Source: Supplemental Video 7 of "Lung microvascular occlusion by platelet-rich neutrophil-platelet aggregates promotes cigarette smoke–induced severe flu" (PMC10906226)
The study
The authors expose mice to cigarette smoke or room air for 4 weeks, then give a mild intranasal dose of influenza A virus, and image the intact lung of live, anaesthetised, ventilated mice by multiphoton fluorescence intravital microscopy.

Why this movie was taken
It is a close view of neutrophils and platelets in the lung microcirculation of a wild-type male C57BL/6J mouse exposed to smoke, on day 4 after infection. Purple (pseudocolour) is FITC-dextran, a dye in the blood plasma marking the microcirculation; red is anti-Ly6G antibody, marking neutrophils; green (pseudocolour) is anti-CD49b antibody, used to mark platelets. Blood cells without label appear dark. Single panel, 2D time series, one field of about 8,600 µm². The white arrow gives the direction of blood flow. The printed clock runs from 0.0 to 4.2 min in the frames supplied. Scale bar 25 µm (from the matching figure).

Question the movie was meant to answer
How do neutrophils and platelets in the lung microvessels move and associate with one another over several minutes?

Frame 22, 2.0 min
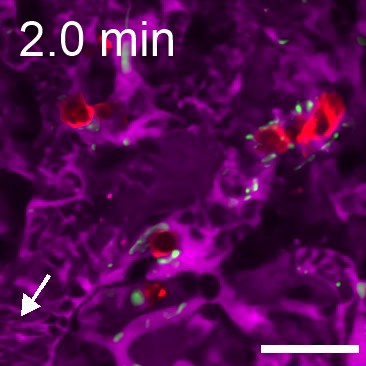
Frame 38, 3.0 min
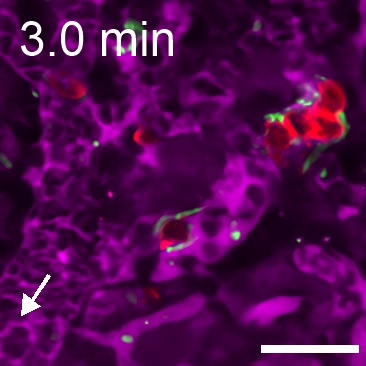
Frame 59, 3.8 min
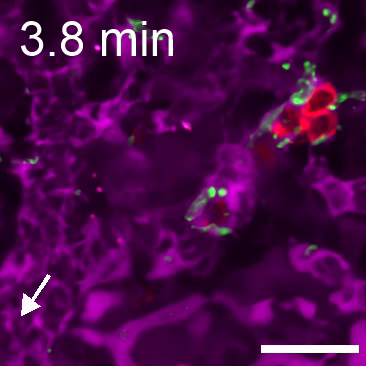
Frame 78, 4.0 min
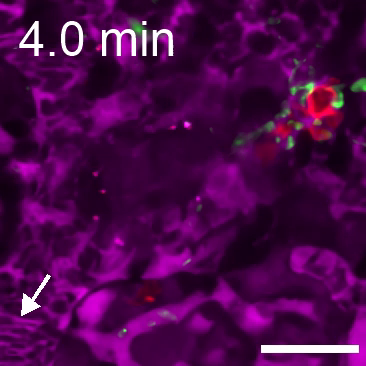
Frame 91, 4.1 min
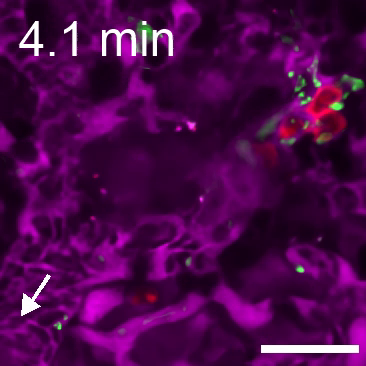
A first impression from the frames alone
Platelet-coated neutrophil switches from slow creeping to a fast burst against the marked flow and reaches the lodged cluster. Seen: the coated Ly6G-positive cell creeps a few micrometres per minute up to 3.7 min, then covers about 20 µm toward the group within about 13 s, while the lower neutrophil and the group hold their places. The coat then merges with the group's strand. Established: intravascular crawling is usually around 10 µm/min, so the burst is too fast for ordinary crawling. Inference: a partial release followed by locally reversed flow, or a pull through platelet strands, so that aggregates grow by merging with mobile complexes as well as by catching single cells from the blood.

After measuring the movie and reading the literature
Neutrophil's sudden sprint rests on a doubtful clock
In one cell of one movie, a platelet-coated neutrophil travels about 24 µm against the marked blood flow to a clump of neutrophils, as the authors report, but its apparent sprint rests on a printed clock that disagrees with the authors' own figure.

First, what could not be settled: the sprint's true speed needs the original time stamps, which are not available, and the internal timing tests are not decisive. Everything below concerns one cell in one movie; 0 of 4 other movies opened show a similar burst, and one of those is too short to test.

What is seen: a platelet-coated neutrophil moves toward a lodged group of neutrophils, against the drawn flow arrow. Its red body goes from (194,225) at frame 57 to (225,205) at frame 63 while the lower neutrophil and the group keep their places. Then the body drops out of clear view; coat and a red fragment continue to about (246,139) at frame 74, and a red body is visible at the group's edge at frames 80, 86 and 99. That it is one cell throughout is inferred.

Why the sprint is doubtful: the movie is four short clips stamped 0-3 min, then sixty frames stamped 3.7-4.2 min. Figure 3A's '6 min' panel matches frame 62, stamped 3.8 min, and the text has the cell joining at 10 min. Video 8 has the same mismatch. The group's appearance changes over about 20 of these frames as much as between clips a printed minute apart. If the frames are thinned seven-fold, as Videos 9 and 15 appear to be, 170-210 µm/min becomes 25-31 µm/min.

What speaks against that reading: Videos 9 and 15 are thinned yet carry long, plausible clocks. The ventilation rhythm in the sixty frames is nearly that of the earlier clips, as unthinned frames predict; thinning is merely compatible. The lower neutrophil and tissue do not show the extra change that the group does. I did not match the '3 min' and '10 min' panels to frames, so the figure's labels could be the loose ones. I put mis-timed crawling at about 65%.

Cause is untested. Strands lie between cell and group at frames 58 and 66-74, but force was not measured. Flow direction beside the cell could not be read; by the arrow the pattern is unchanged. Stagnation beforehand was not found.

The core event, a platelet-bound neutrophil crawling upstream and enlarging an aggregate, is what the source paper reports, with counts and velocities in Figure 3C-E. What is left is a possible late acceleration in distance per frame, seen once.

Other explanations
1. A true burst at 2-3.5 µm/s, by a pull along platelet strands: about 12%. For: strands lie between cell and cluster in f58 and f66-74; the clock may be right (points a-d above). Against: clock mismatch; tension untested.
2. A true burst by locally reversed flow or rolling: about 12%. Flow direction beside the cell is untested in effect: red-cell texture there is incoherent (0.04-0.24). By the arrow it stays at 51-56 degrees, 53 during the burst, which gives no sign of a wider change but cannot exclude a local one.
3. Different neutrophils at different depths: about 8%. Single-plane data; the red body is lost after f63-64, so identity to f80 is inferred. Against: stepwise travel of the coat, and the authors treat it as one cell.
4. Drift: about 1%; static neutrophil and cluster hold position.
The rest is left unassigned.

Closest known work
Nearest and opened: PMC10906226 (source; passages, Figure 3, supplement text). Same cell, same movie, same upstream crawl and joining; differs in giving a 10 min time base and no fast phase. What is left as new is only a possible late acceleration, n = 1.
PMC8089477 (opened, passages): lung neutrophil clusters enlarge as circulating neutrophils stop in the microvessels after E. coli challenge; differs in stimulus and in the source of added cells.
PMC11552338 (search opening only): neutrophils crawling among growing thrombi in flow chambers, thrombus-directed; ex vivo.
PMC4928115 (search opening only): breaking a tether makes a rolling neutrophil jump forward; in vitro, no platelet cluster.
PMC8632260 (search opening only): neutrophil recruitment and platelet aggregation in the influenza lung; single-cell motion not seen in the part read.

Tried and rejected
Ventilation phase as proof that frames 41-100 are consecutive: phase is steady there, but 7-fold thinning can give a compatible rhythm and thinned Video 9 also peaks near lag 6, so it decides neither way. Hidden one-minute splices every ten frames in 41-100: no dips at 50-90, while known splices 20, 30 and 40 give clear dips, rejected. Flow stagnation before the burst: 0.69 before, 0.65 after, no clear difference. Red-cell shifts by cross-correlation: inconsistent, some at the search limit or contaminated by the cell. Texture as a flow-direction readout: uninformative near the cell.

